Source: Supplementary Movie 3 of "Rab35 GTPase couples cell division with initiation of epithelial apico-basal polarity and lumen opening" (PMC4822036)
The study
The authors grow MDCK (dog kidney epithelial) cells in Matrigel, where single cells divide and develop into hollow cysts. They ask whether Rab35 and the transmembrane protein podocalyxin (PODXL), a classical apical marker, work together when the cyst first becomes polarised.

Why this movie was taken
It follows a PODXL mutant around the first division of a cyst-founding cell. Endogenous PODXL was depleted by siRNA and replaced with siRNA-resistant, full-length GFP-PODXL carrying two point mutations in its cytoplasmic tail (V496A/Y500A), designed to disrupt binding to Rab35. The cells also express wild-type mCherry-Rab35; Rab35 itself is not depleted. Left panel: merge, mCherry-Rab35 in red and GFP-PODXL mutant in green. Right panel: the GFP-PODXL mutant alone, in grey. Images were taken every 5 min with a 100x objective and deconvolved; the printed clock (hour:min) runs from 00:00 to 02:50. The caption gives a 5 mm bar, presumably 5 µm; no bar is visible in the two frames checked.

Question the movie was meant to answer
Where does the mutant PODXL go in the cell over time, and how does its location compare with that of Rab35?

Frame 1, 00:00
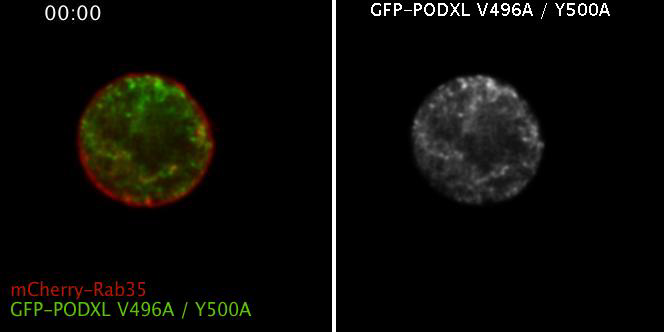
A single MDCK cell founds the cyst, so its first division must set up an apical side between two daughters. In earlier work on wild-type cysts, PODXL starts on the surface facing the matrix, is endocytosed, and travels in vesicles to the new daughter-daughter interface around the midbody, where the lumen opens. Rab35, a GTPase that binds membranes in its GTP form, acts at the plasma membrane, on endosomes and at the cytokinetic bridge, so it could capture PODXL vesicles at that site through PODXL's tail. The V496A/Y500A mutation is meant to break that contact while leaving Rab35 in place, testing whether the cargo still finds the interface.

Here the founder is one round, undivided cell with no neighbour and so no daughter interface to target. Rab35 lines nearly the whole periphery, whereas mutant PODXL sits mostly in puncta and short strands inside that rim, densest beneath one stretch of cortex. These are probably endosomal or secretory carriers. A few structures carry both signals, but shared position at this resolution does not show binding. The large PODXL-poor interior is probably the nucleus or, if the cell is already in mitosis, the spindle region; without a DNA marker, roundness alone cannot decide.

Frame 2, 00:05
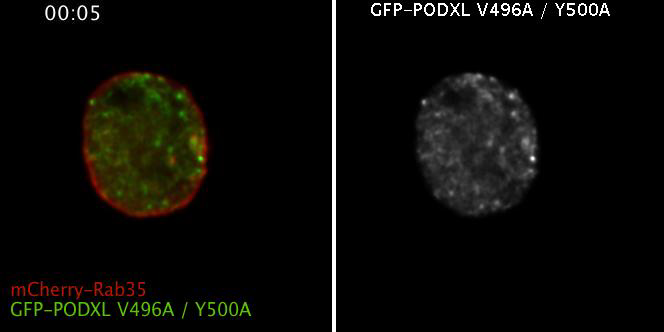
The founder has probably entered anaphase. In five minutes it changes from a circle to an oval, lengthening along one axis while narrowing across it, as dividing cells do when the spindle elongates and the cortex relaxes at the poles and tightens at the equator. The large PODXL-poor interior is now crossed by puncta and haze, and a smaller clear area lies near one end of the long axis. An interphase nucleus would not normally disappear so quickly, so this favours the mitotic reading; the small clearing could be one separating chromosome mass, although a focus shift or cell rotation could also rearrange the interior. No furrow has formed.

Rab35 still outlines the whole cortex. The dense PODXL patch has thinned, leaving scattered puncta, some very bright and close against the Rab35 rim. Puncta cannot be tracked across five-minute gaps, so delivery, internalisation and simple dispersal remain indistinguishable. With no daughter interface yet, the mutation's effect is still untested.

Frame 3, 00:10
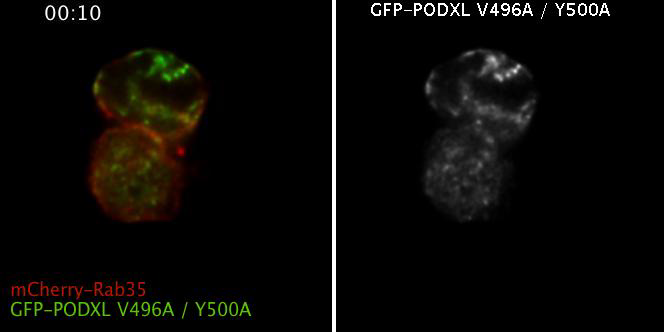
The founder has cleaved into two daughters within five minutes, which supports the earlier anaphase reading. A contractile ring has presumably pinched the equator, leaving deep clefts on both sides of a new contact. Whether a thin cytoplasmic bridge still joins the daughters cannot be seen.

Rab35 lines this contact clearly while fading along much of the upper daughter's outer cortex, although two apposed membranes would strengthen its signal there even without recruitment. Mutant PODXL does not concentrate with it: its brightest clusters and a chain of puncta lie near the upper daughter's far pole, with short patches on its outer cortex. A dimmer PODXL band crosses the same daughter between its clear spaces and the contact, so some carriers lie on that side, but the contact itself has only weak spots. The polar cluster is probably endosomes or Golgi gathering near a spindle pole. In the study's wild-type PODXL doublet, the contact is already the brightest PODXL site in the first frame after cleavage. This is therefore a first sign of mistargeting, although one doublet of each kind and five-minute sampling leave room for variation.

PODXL-poor spaces in the upper daughter may hold chromatin; the lower, evenly speckled daughter may be cut at another level. The Rab35 dot outside the cleft could be shed membrane or midbody material.

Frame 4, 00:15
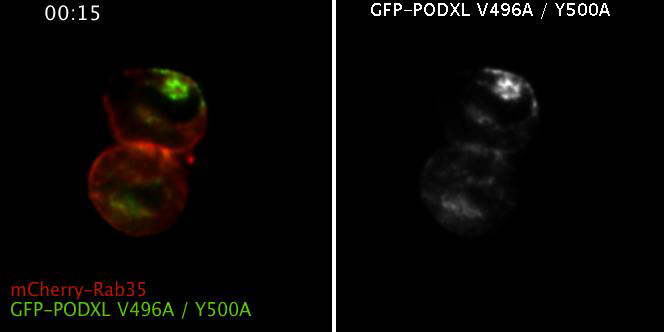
The daughters are leaving cytokinesis, and mutant PODXL is gathering at the end of the upper daughter farthest from its sister. The separate polar clusters have become one compact rosette with a dimmer centre. Motors probably drew recycling endosomes or Golgi elements around the centrosome left at the old spindle pole. PODXL also lines the nearby outer cortex, while its patch on the opposite flank has gone from view. In the lower daughter, diffuse speckles give way to a weaker streak, also beyond a clear space from the contact; the clear spaces are probably reforming nuclei, although a focus change could contribute.

Rab35 brightens at the contact in two thickened patches. Uneven enrichment suggests recruitment beyond simple membrane doubling, but a tilted interface could look similar. Only faint mutant PODXL reaches this contact, so the two proteins' main pools are now more clearly separated. The polar store is not itself abnormal: at the same stage the study's wild-type PODXL doublet forms one too, but keeps a strong PODXL band on the contact as well. What the mutant lacks here is that early contact pool, which fits lost tethering, although a single control doublet cannot exclude slower delivery.

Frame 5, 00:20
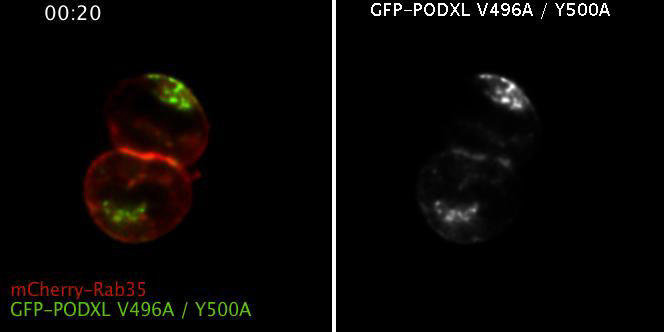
The two daughters now form a near mirror image, with Rab35 concentrated where they meet and most mutant PODXL held on the far side of each cell. In the upper daughter the rosette has loosened into separate puncta packed against the distal cortex. In the lower, the weak streak has sharpened into a brighter, cup-shaped cluster beyond the clear space. Having this pool in both daughters fits recycling endosomes or Golgi regrouping behind the reforming nuclei, though a focus shift may explain some of the sharpening.

Rab35 has merged into a narrow, continuous band along the contact, so the earlier thick patches may partly have reflected a tilted interface. Mutant PODXL also marks this band in faint segments, so it is not wholly excluded. This may be inherited surface protein, Rab35-independent delivery or residual binding.

The Rab35 dot by the cleft now seems joined to the lower daughter by a short stalk, making a small protrusion or tethered remnant likelier than free debris.

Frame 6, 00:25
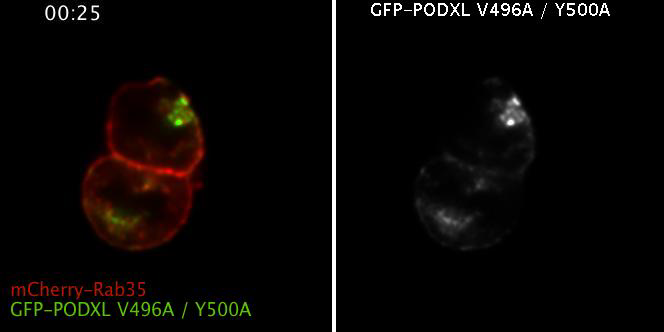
The daughters are settling against each other, and mutant PODXL is still not building up between them. The upper daughter has changed from rounded to more angular, with a broad base along a smoother contact, as cells do when mitotic cortical tension relaxes and adhesion takes over. Rab35 now outlines its outer cortex sharply, so the contact stands out less. A focus shift probably contributes, which weakens the case for strong Rab35 recruitment there.

In the upper daughter, PODXL carriers have packed back into a compact cluster beside the outer flank, while the distal cortical patch has largely faded. Internalisation or a changed optical section could explain that loss. PODXL segments on the contact have also dimmed, so the earlier signal there was not the start of steady accumulation.

The lower daughter's distal cluster is dimmer and more diffuse. A spot carrying both proteins now sits between its clear space and the contact, possibly a shared endosome near the interface, but neither its direction of travel nor binding is shown.

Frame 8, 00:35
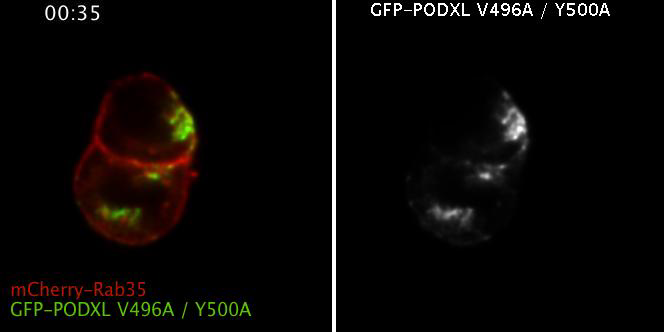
Mutant PODXL is now building up beside the contact, but in only one daughter and mainly beneath the membrane. In the lower cell, the weak spot carrying both proteins has brightened over ten minutes into a PODXL-rich cluster, with small spots reaching the Rab35-lined interface. This weakens the idea that the mutant cannot approach this side. Carriers may arrive without Rab35 binding but fuse or anchor poorly, although slow delivery or residual binding would look similar. Most PODXL remains elsewhere: the lower cell's distal pool has sharpened into a ribbon, more suggestive of Golgi than scattered endosomes.

In the upper daughter, the cluster has spread and flattened against the outer flank, and PODXL lines the cortex from there toward the contact edge. This could be insertion into matrix-facing membrane or carriers held just beneath it.

The clefts are shallower and the contact bows into the lower cell, consistent with continued adhesion and unequal tension. No lumen is visible.

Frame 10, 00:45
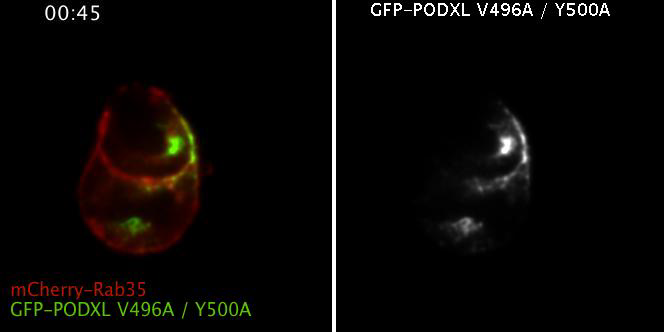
The upper daughter now seems to hold mutant PODXL in two places: at its outer surface and in a compact internal store. The patchy flank signal becomes a nearly continuous line overlapping Rab35 along the cortex, while the spread cluster condenses and separates from that cortex. This favours PODXL in the matrix-facing membrane over carriers merely held beneath it, through either new insertion or retention of surface protein; a shifted optical section could sharpen the separation. The internal store is probably Golgi or pericentrosomal recycling endosomes.

PODXL also reaches the contact more convincingly. The lower daughter's cluster has given way to a thin, beaded band along the half nearest that PODXL-lined flank. Carriers may have fused there, or surface protein may have spread around the contact edge. So the mutant is not barred from the interface, but it is not concentrated there either.

The lower distal pool compacts, then loosens and dims. The cleft beside the PODXL-rich flank has nearly vanished, consistent with spreading adhesion. No lumen is visible.

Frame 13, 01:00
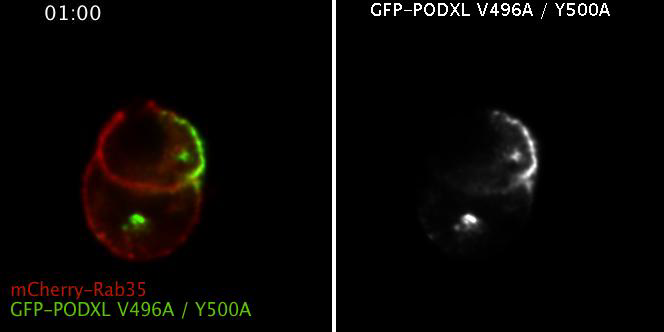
The upper daughter is probably moving mutant PODXL from its internal store to the matrix-facing surface. The compact store loosens, sends out short arms, and shrinks to a small spot, while the outer line brightens and extends toward the distal pole. Opposite changes in the two pools suggest exocytosis, or recycling without recapture, although a focus shift could dim the store.

PODXL's gain at the contact does not last. It briefly brightens along the half nearest this flank, then retreats to the contact edge, leaving little along the Rab35-lined interface. Loss from the contact is not by itself a mutant trait: in the study's wild-type PODXL doublet the early contact band has also faded by this stage, leaving PODXL in internal stores and almost none on the outer surface. The abnormal step is more likely the destination, since this mutant is going to matrix-facing membrane. The edge signal may be outer-surface protein spreading inward or being held at the junction.

Rab35 persists along the contact and the opposite, PODXL-poor flank, so the proteins now mark largely different membranes. The lower daughter still holds PODXL in a compact distal store, so its earlier dimming was not depletion, and its own outer cortex remains mostly bare. No lumen is visible.

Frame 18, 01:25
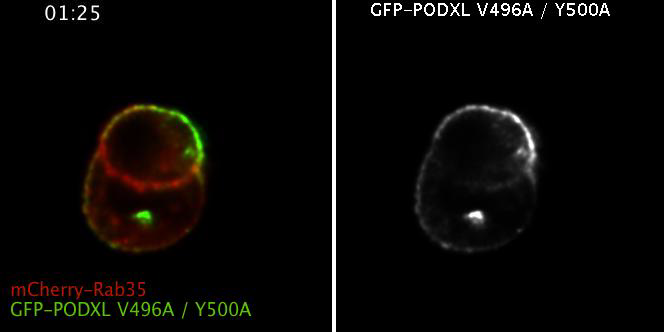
Both daughters are now establishing mutant PODXL on their matrix-facing surfaces, while the interface between them stays PODXL-poor. In the upper daughter, PODXL spreads gradually from the rich flank over the distal pole and down the opposite side. In the lower daughter, a thin line emerges along the outer cortex, clearest on the side away from that flank. Lateral diffusion could spread surface protein within each cell, but the lower cell probably supplies its own by secretion or recycling. Its compact store persists, so any export must be partial or replenished.

The upper daughter also gathers PODXL and Rab35 into a bright cluster beside the contact edge for about fifteen minutes, then the cluster loosens and shrinks. PODXL never spreads strongly from it along the Rab35-lined contact, which favours failed delivery or retention there rather than absence of nearby carriers. The two proteins now share much of the outer membrane, so the earlier separation of flanks was temporary; the contact remains their clearest difference. No lumen is visible.

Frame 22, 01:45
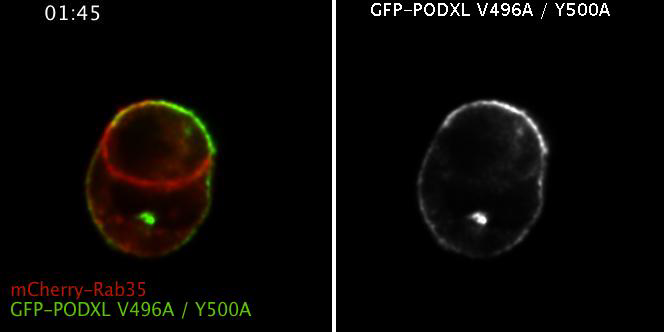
The doublet is settling into an inverted arrangement for an apical marker: mutant PODXL faces the matrix, while the daughter-daughter interface carries mainly Rab35. The lower daughter's thin PODXL line now also runs up the side next to the rich flank, so it follows most of that cell's outer surface. In the upper daughter, PODXL stays strong along the flank and stops abruptly at the contact edge. Lateral mixing alone should blur that boundary, so a junctional fence or selective removal from the contact is probably holding it.

The upper cell's cluster beside the contact edge disperses within about ten minutes, and faint PODXL segments on the interface come and go without building up, again favouring failed delivery or retention. The lower store changes shape but persists.

Adhesion seems to be extending: the lower daughter reaches up around the upper one, and Rab35 forms a smoother curved band there. Part of the Rab35-rich, PODXL-poor flank noted earlier may therefore be contact, not free surface. No lumen is visible.

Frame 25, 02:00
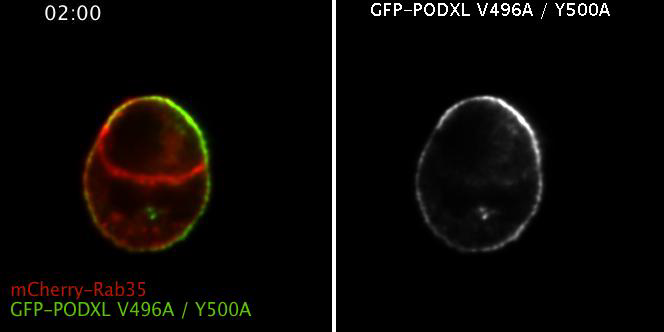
The lower daughter's internal store of mutant PODXL is shrinking. The compact store bends, breaks into two small spots and loses about four fifths of its signal within fifteen minutes. PODXL on that cell's outer cortex becomes more even and brighter on the side below the rich flank, as expected if the store is recycling to the matrix-facing surface and as the upper daughter's earlier sequence suggested. The link is weak here: Rab35 brightens over much of the doublet in the same frames, so part of the cortical gain may be a change of optical section or display. Degradation or movement of the store out of focus could also dim it, and two spots remain, so it has not been emptied.

None of this loss is matched by a gain at the interface: Rab35 still lines the contact continuously, and PODXL remains barely detectable there. Rab35 alone at the contact therefore does not suffice to collect this mutant.

The remaining notch beside the rich flank smooths away, giving the doublet an egg-shaped outline, as expected if adhesion tightens the pair. No lumen is visible.

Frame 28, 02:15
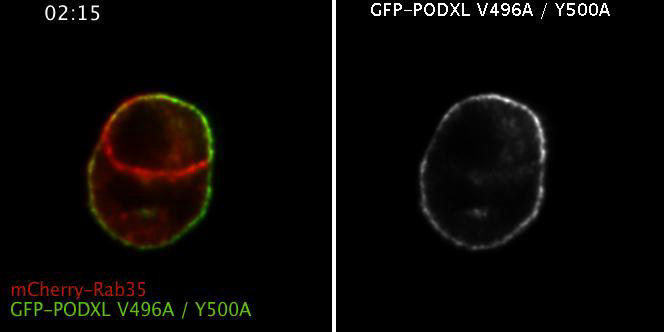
The two daughters are becoming less unequal in mutant PODXL along their matrix-facing membranes. The upper daughter's rich flank briefly thickens into a bright patch at its cortex, which is gone five minutes later, and the flank then dims, so its line falls from about three to four times the lower daughter's brightness to about twice. Lateral diffusion within the upper cell could contribute, but faint puncta also appear beneath that flank, so some surface PODXL may be entering endosomes. Bleaching or a slight focus change could contribute to the dimming.

The lower daughter's store rebrightens before flattening and fading to a weak streak; recycling in and out of it is likelier than one-way export, though movement through the focal plane could look similar.

Rab35 extends a small bump from the contact into the lower daughter, later with a trace of PODXL beside it. This could be an endosome docking or a membrane fold. PODXL does not spread along the interface from there, and no lumen is visible.

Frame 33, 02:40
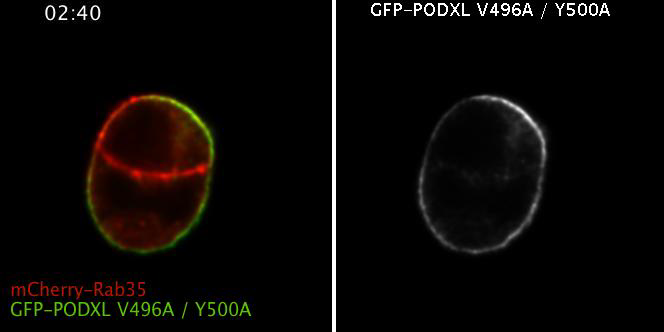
The upper daughter is polarising its outer surface again, so the evening-out I described at 02:15 did not last. PODXL puncta gather beneath the rich flank, and by 02:40 that flank is a thick, continuous PODXL line while the haze below it has thinned slightly. Exocytosis of a local recycling pool could do this. The opposite flank keeps Rab35 but loses much of its PODXL, so retrieval or uneven retention may also contribute; a tilted section could exaggerate the difference.

The lower daughter's store condenses to one spot, then fades and is essentially gone by 02:40. Its outer line stays fairly even without clearly brightening, so export, degradation and movement out of focus all remain possible.

The contact flattens and the outline smooths to an oval, probably as tension between the daughters balances. Rab35 there becomes beaded, perhaps in membrane folds or docked endosomes, but PODXL shows only faint, broken segments and no lumen is visible. Nearly two and a half hours after cleavage, simple slow delivery looks increasingly unlikely.

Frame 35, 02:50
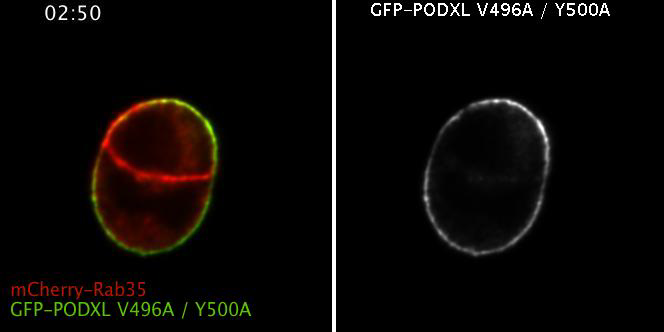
The doublet ends the movie with its apical marker still inverted: mutant PODXL lines the matrix-facing membrane of both daughters, while Rab35 holds the interface. One PODXL segment brightens midway along the contact at 02:45 and is almost gone five minutes later, so carriers or surface protein probably still reach this membrane but are not kept. A shallow dent at the contact edge below the rich flank also appears and vanishes, probably a brief shift in tension.

PODXL partly returns to the upper daughter's opposite flank, so the contrast between flanks eases again. The rich flank does not lose its PODXL overall; its brightest part shifts toward the contact edge, as lateral movement or local recycling could do. The haze beneath it fades.

Rab35's beads merge into a smoother line, and no lumen is visible. Early MDCK doublets commonly pass through an inverted state before reorienting (PMC11609601), so inversion alone is not a defect. But by this clock time the study's wild-type PODXL doublet has a bright PODXL line on its contact and almost none outside, whereas wild-type PODXL in its Rab35-depleted doublet stays on the outer surface, like this mutant. Rab35 therefore occupies the interface without collecting this mutant, as expected if it captures PODXL through the tail. The mutations could also disturb other tail partners, and each condition is shown in a single doublet.

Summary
In earlier work on wild-type cysts, PODXL leaves the matrix-facing surface in vesicles that dock at the new daughter interface, marking where the lumen opens. Rab35 could capture these carriers through PODXL's tail. Here a founder with mostly punctate mutant PODXL (00:00) lengthens at 00:05 and has cleaved by 00:10. Rab35 lines the new contact, while by 00:20 PODXL gathers into stores, probably Golgi or recycling endosomes, on the far side of each daughter. PODXL reaches part of the contact at 00:35–00:50, dims there by 01:00, and later shows only faint or brief segments. The upper daughter's store shrinks as its outer surface gains PODXL (00:45–01:00); the lower daughter's surface follows by 01:25, and its store shrinks around 02:00, briefly rebrightens and is gone by about 02:35. Export to the surface probably explains much of this, although degradation or focus may contribute. By 02:50 adhesion has made a smooth doublet with PODXL facing the matrix, Rab35 along the interface and no visible lumen.

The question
The mutant goes from internal puncta (00:00) to stores away from the interface (00:20), then to the matrix-facing membrane (02:00, 02:50). Rab35 occupies both outer cortex and contact, so the two overlap outside but differ at the interface, where PODXL is only faint or transient (strongest around 00:45–00:55). The movie answers the location question clearly for this doublet. The study's other movies sharpen it. Wild-type PODXL marks the contact in the first frame after cleavage, withdraws into internal stores by about 01:00, then returns as a bright patch from about 01:35 that lengthens into a line. Internal stores and an early loss from the contact are therefore normal; the mutant lacks the strong early contact band and the lasting return. Wild-type PODXL in a Rab35-depleted doublet ends on the outer surface, like the mutant. The mechanism is answered only partly: Rab35 at the contact is not enough to accumulate this mutant, as expected if tail binding is needed. In tumour cells changes at the same two residues reduced PODXL–Rab35 co-precipitation (PMC6265295), but this movie does not measure binding, other tail partners may be affected, and each condition is one doublet.

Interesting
1. The inverted surface appears largely rebuilt after division. Little continuous PODXL lines the cortex at 00:00, and apart from a faint arc around 00:30 the lower daughter's is mostly bare until after 01:00. The Rab35-depleted doublet instead shows an outer PODXL line soon after cleavage and keeps it. The mutation may therefore spare internalisation but misdirect return. Moderately sure; surface-antibody pulse-chase or a pH-sensitive extracellular tag would test it.

2. The destination of the stores differs more than their formation. Wild-type stores give way to a contact patch, mutant stores to outer membrane, although mutant PODXL briefly reaches the contact. Carriers may fail to fuse there, or protein may be removed while junctions block mixing with the outer line. In tumour cells the same mutations sent PODXL to late endosomes (PMC6265295), so the stores' identity also matters. The difference in outcome is clear; the cause is uncertain. Faster imaging, photobleaching along the outer membrane and dynamin inhibition, with ZO-1, Rab11 and CD63 markers, could separate these.

3. The upper daughter surfaces PODXL about 40 minutes before the lower, starting at one flank. Unequal inheritance of carriers, centrosome age or local matrix contact could explain this. Low confidence from one doublet; three-dimensional imaging of many doublets with centrosome and integrin markers would tell.

